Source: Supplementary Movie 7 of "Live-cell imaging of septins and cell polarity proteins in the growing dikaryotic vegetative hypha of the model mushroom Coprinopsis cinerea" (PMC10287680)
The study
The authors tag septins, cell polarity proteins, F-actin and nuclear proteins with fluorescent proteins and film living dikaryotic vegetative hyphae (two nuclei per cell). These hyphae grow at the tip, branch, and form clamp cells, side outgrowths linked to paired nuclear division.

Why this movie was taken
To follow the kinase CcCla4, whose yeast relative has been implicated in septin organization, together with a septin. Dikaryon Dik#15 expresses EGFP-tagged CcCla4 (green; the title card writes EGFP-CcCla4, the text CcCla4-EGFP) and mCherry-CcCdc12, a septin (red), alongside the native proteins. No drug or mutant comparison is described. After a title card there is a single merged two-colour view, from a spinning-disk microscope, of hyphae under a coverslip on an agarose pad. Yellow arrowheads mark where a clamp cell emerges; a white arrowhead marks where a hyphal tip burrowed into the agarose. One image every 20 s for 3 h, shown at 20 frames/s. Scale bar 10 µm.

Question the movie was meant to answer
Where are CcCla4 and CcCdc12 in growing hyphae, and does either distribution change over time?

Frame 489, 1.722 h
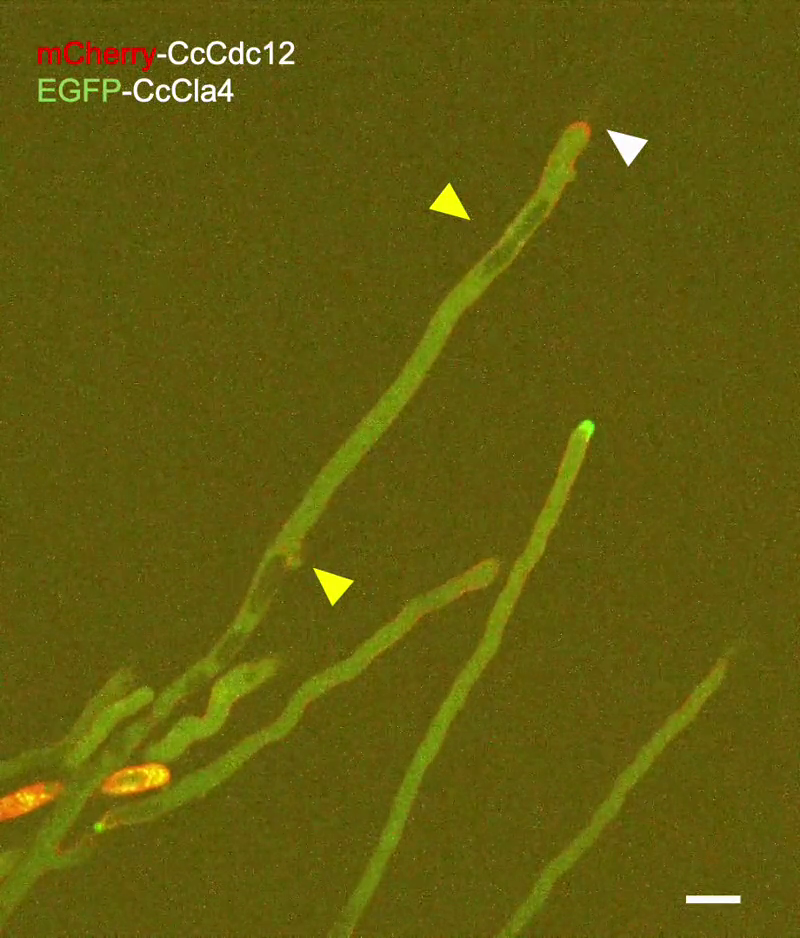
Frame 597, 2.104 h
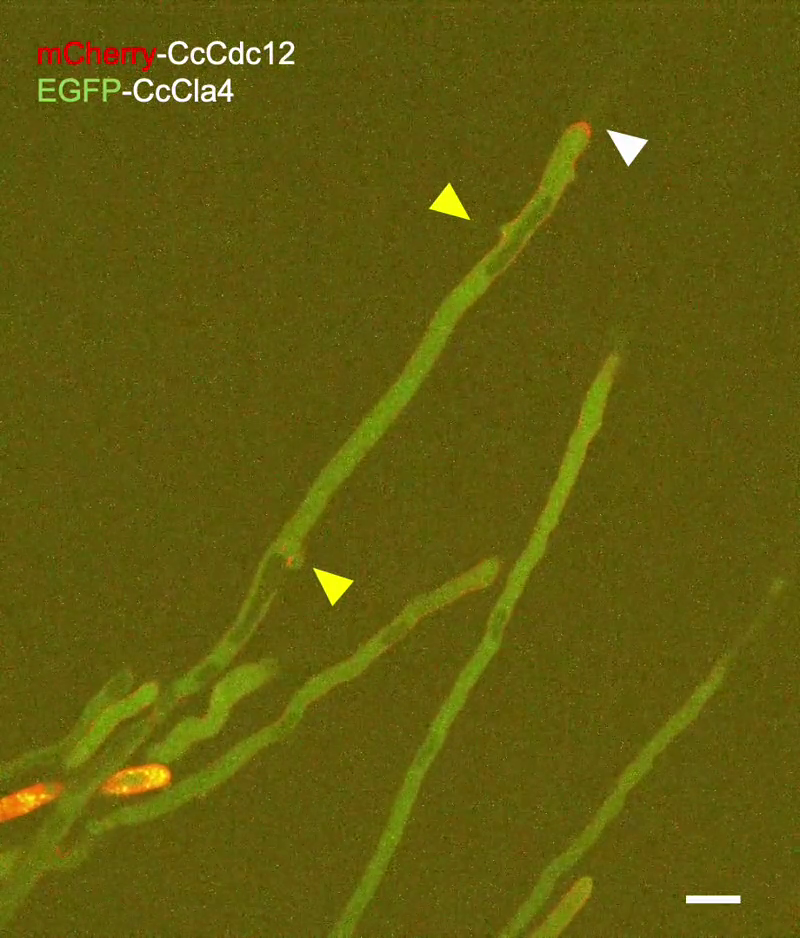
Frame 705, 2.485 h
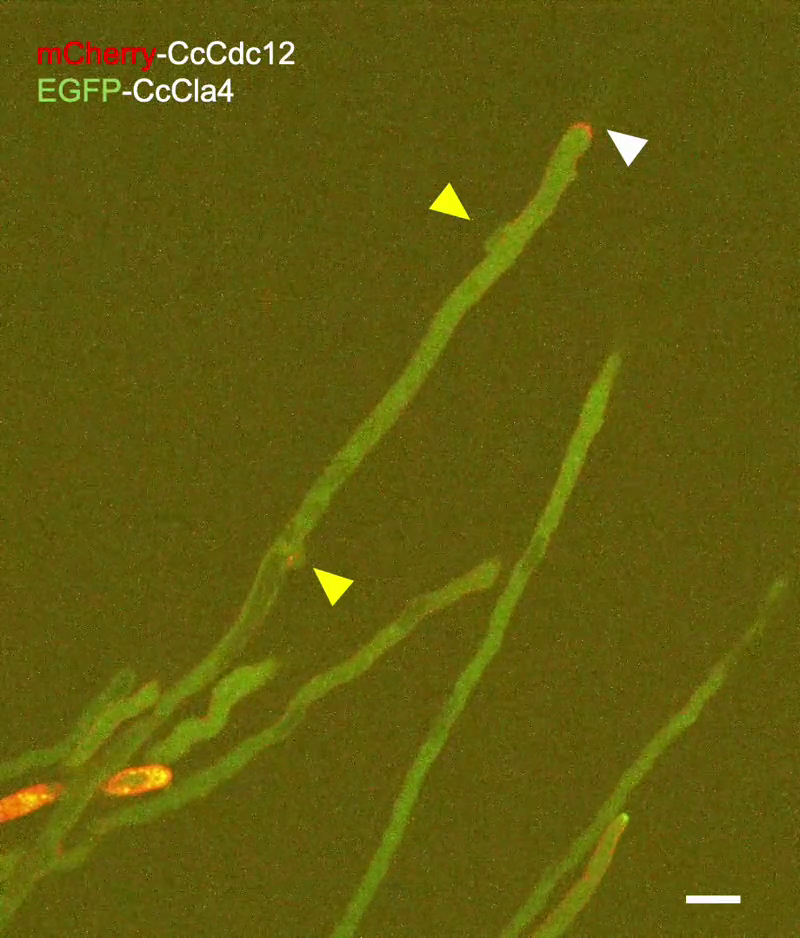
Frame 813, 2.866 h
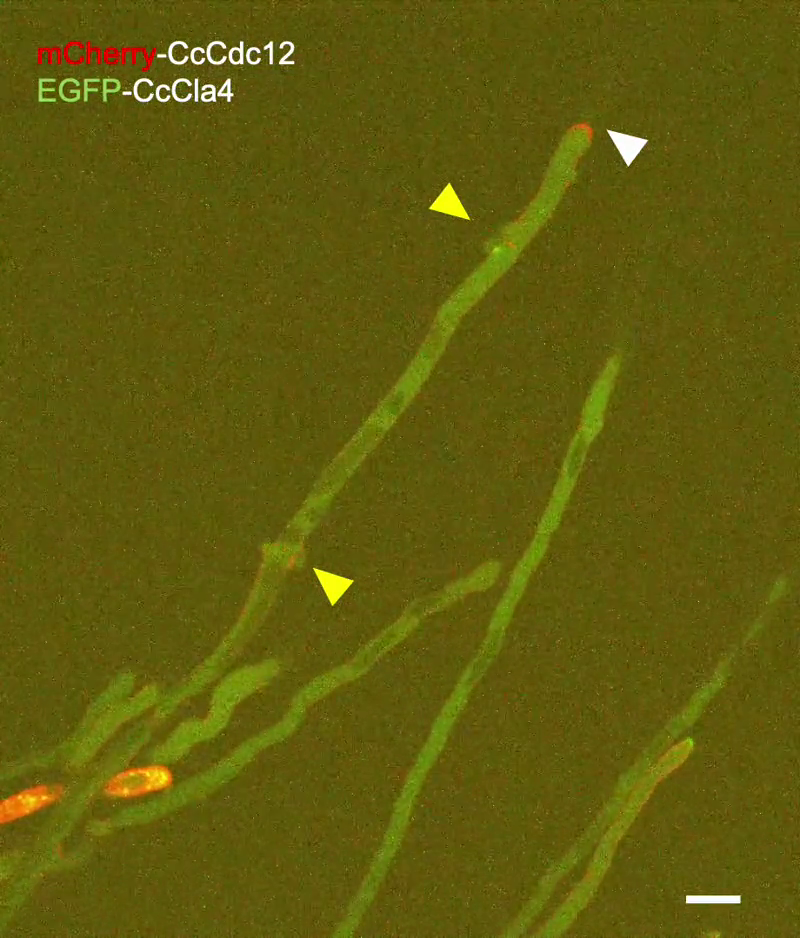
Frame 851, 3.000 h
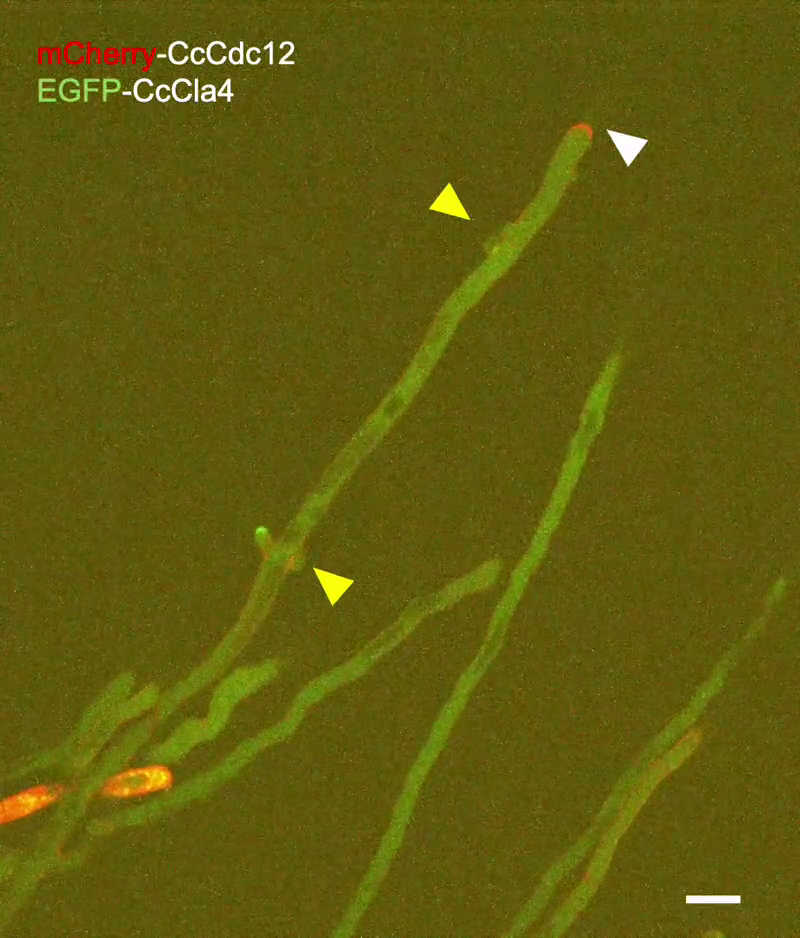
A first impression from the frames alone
A growing tip loses its CcCla4 cap, gains apical septin and arrests for the rest of the movie where it meets a neighbouring hypha. Seen: the lower branch grows at nearly 1 µm/min with a CcCla4 cap. It then loses the cap after about 1.52 h, nearly stops by 1.6 h and does not resume by 3.00 h, and CcCdc12 wraps its dome. In the sheets from 1.542 h on, the tip sits against or within a few µm of the central hypha, which had passed that place slightly earlier. The notes do not mention this neighbour. Known: fungal hyphae can avoid, arrest at, or fuse with neighbours. Inference: contact or proximity may switch the apex from a kinase state to a septin-capped resting state. Losing the cap argues against homing for fusion, where a polarity focus would be expected to persist. The newly arrived hypha also loses its cap near 3.00 h as it converges on an older hypha, a possible second case. It is a single clear event, and the hyphae may lie at different depths.

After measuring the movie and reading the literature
Tip 'stop' near a neighbour probably means burrowing
A fungal tip that seems to lose its growth marker and stop beside another filament may simply have grown out of the thin imaged layer into the gel, as bright-field footage of the same colony shows for three other tips, but no bright-field view covers this tip itself.

The test that would decide this, bright field or a z-stack at the tip itself, is not available: the tip falls outside the Movie 13 crop. What follows is therefore an inference about one tip.

Seen: the lower branch extends at about 0.92 µm/min, slows to about 0.37 µm/min from 81 min, and its fluorescent outline is fixed from about 92 to 180 min. Its CcCla4 apex/shank ratio falls from 2.1-2.5 to about 1.0, and septin closes over the dome. The tip first slows and widens to about 4.2 µm with its cap bright; the cap goes last. It sits about 2 µm from the neighbour in the image plane, with no visible contact.

The reading that proximity switches the tip to a septin-capped resting state is not supported. Movie 13 is the same field with bright field. In it, 3 of 3 tips I compared keep growing beyond a fixed fluorescent end: the lead tip by at least 17 µm, a left branch by about 42 µm (bright field measured, fluorescent end by eye) and the curly branch (by eye). Movie 14 adds 1 of 1. The title cards call the lead tip's behaviour burrowing into the agarose. Of two tips that approach a hypha, the second keeps its cap and keeps growing alongside the older hypha from about f731 to f811, losing the cap only at f819-827. The central tip, with nothing ahead, also slows, widens and loses its cap.

Several results go against my reading. No clear haze appears beyond this tip, whereas the lead gave one. That objection is weakened because the left branch's continuation adds only about 1 green grey level. The central and right tips dived with a tapered, blurred continuation, not this rounded dome. A streak beyond the neighbour is not convincing. I put burrowing at about 68%, arrest for another reason at 18%, proximity-triggered arrest at 10%.

The source figures that bear on this experiment, Figs 2, 5 and 6, do not show the branch, nor does the text I read. The nearest known work, PMC8092280, links stopping and loss of an apical marker under forced confinement. What remains is a caution for this field of view: a fixed outline and a lost cap do not establish growth arrest without bright field.

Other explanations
1. True arrest unrelated to the neighbour: age, local gel stiffness or light dose (about 18%). For: rounded sharp dome, swelling before the stop, no proven continuation, nuclei halting well behind the tip. Against: 3 of 3 compared tips in the field were still growing. No test separates this from the best explanation at this tip.
2. Arrest triggered by proximity or contact (about 10%). For: slowing begins at a 3.6 µm gap, stop at about 2 µm. Against: 1 of 2 approaching tips at most. The second, late-arriving tip keeps a bright cap and keeps growing from about f731 to f811, alongside or overlapping an older hypha, then loses the cap at f819-827; the delayed loss is itself not incompatible with a slow proximity effect. The central tip, with nothing ahead, also slows (about 1.3 to 0.7 µm/min), widens (3.2 to 4.2 µm) with a bright cap, then loses it.
3. Growth over or under the neighbour without entering the pad (about 3%). Optically alike; the only lead is a faint late red streak.
4. Bleaching or display artefact (under 1%). Background is stable and neighbouring tips keep bright caps.

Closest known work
Nearest opened: PMC8092280 (passages). Hyphae in 1 µm channels, including the C. cinerea dikaryon, often stop; in N. crassa arrest coincides with loss of apical GFP-CHS-1, and exiting tips swell. Same: stopping with loss of an apical marker, and swelling. Differs: forced confinement, no Cla4 or septin, no neighbouring hypha.
PMC10287680 (opened, source): same strain, field and proteins; title cards label burrowing of the lead tip. It does not describe the lower branch.
PMC4371639 (title and abstract opening only): C. albicans tips reposition the Spitzenkörper on touch. Differs: reorientation, not cap loss with arrest.
PMC5362242 (title and abstract opening only): a septin ring at a V. dahliae penetration interface. Differs: a specialised infection structure.
What is left as new: no established biology; only the caution that fixed outline plus cap loss is ambiguous here, and an untested single tip.

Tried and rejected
- Long-exposure averages and sample disks around the focal tip: no clear continuation in the open directions; the same disk test detects the lead extension. Other directions are hidden by the central hypha.
- Haze as a test of burrowing: in Movie 13 the left branch's tube, visible in bright field, adds only about 1 green grey level, so absence of haze does not exclude burrowing. The red value there was uninformative, because a text label overlaps the region.
- Line search and kymograph beyond the neighbour: late red streak at most 4.2 robust SD among many tested lines, with 2-4 SD maxima elsewhere; rejected.
- Movie 13 registration: correlation 0.93, but the lead tip maps about 20 px from its measured place; too small to bring the focal tip into the crop. An earlier run returned nothing.
- A hypha entering the Movie 13 corner late maps onto the extension of the central hypha (inferred), so it does not show the lower branch.
- Automatic fluorescent endpoints of the left and curly branches failed: checks were captured by the main hypha, the text label and an arrowhead. The automatic bright-field end of the curly branch leaves the panel. These were read by eye.
- Tracking of the late-arriving hypha returned no rows; judged by eye.
- Cap ratio of the central tip is noisy (0.83-1.86 before cap loss).

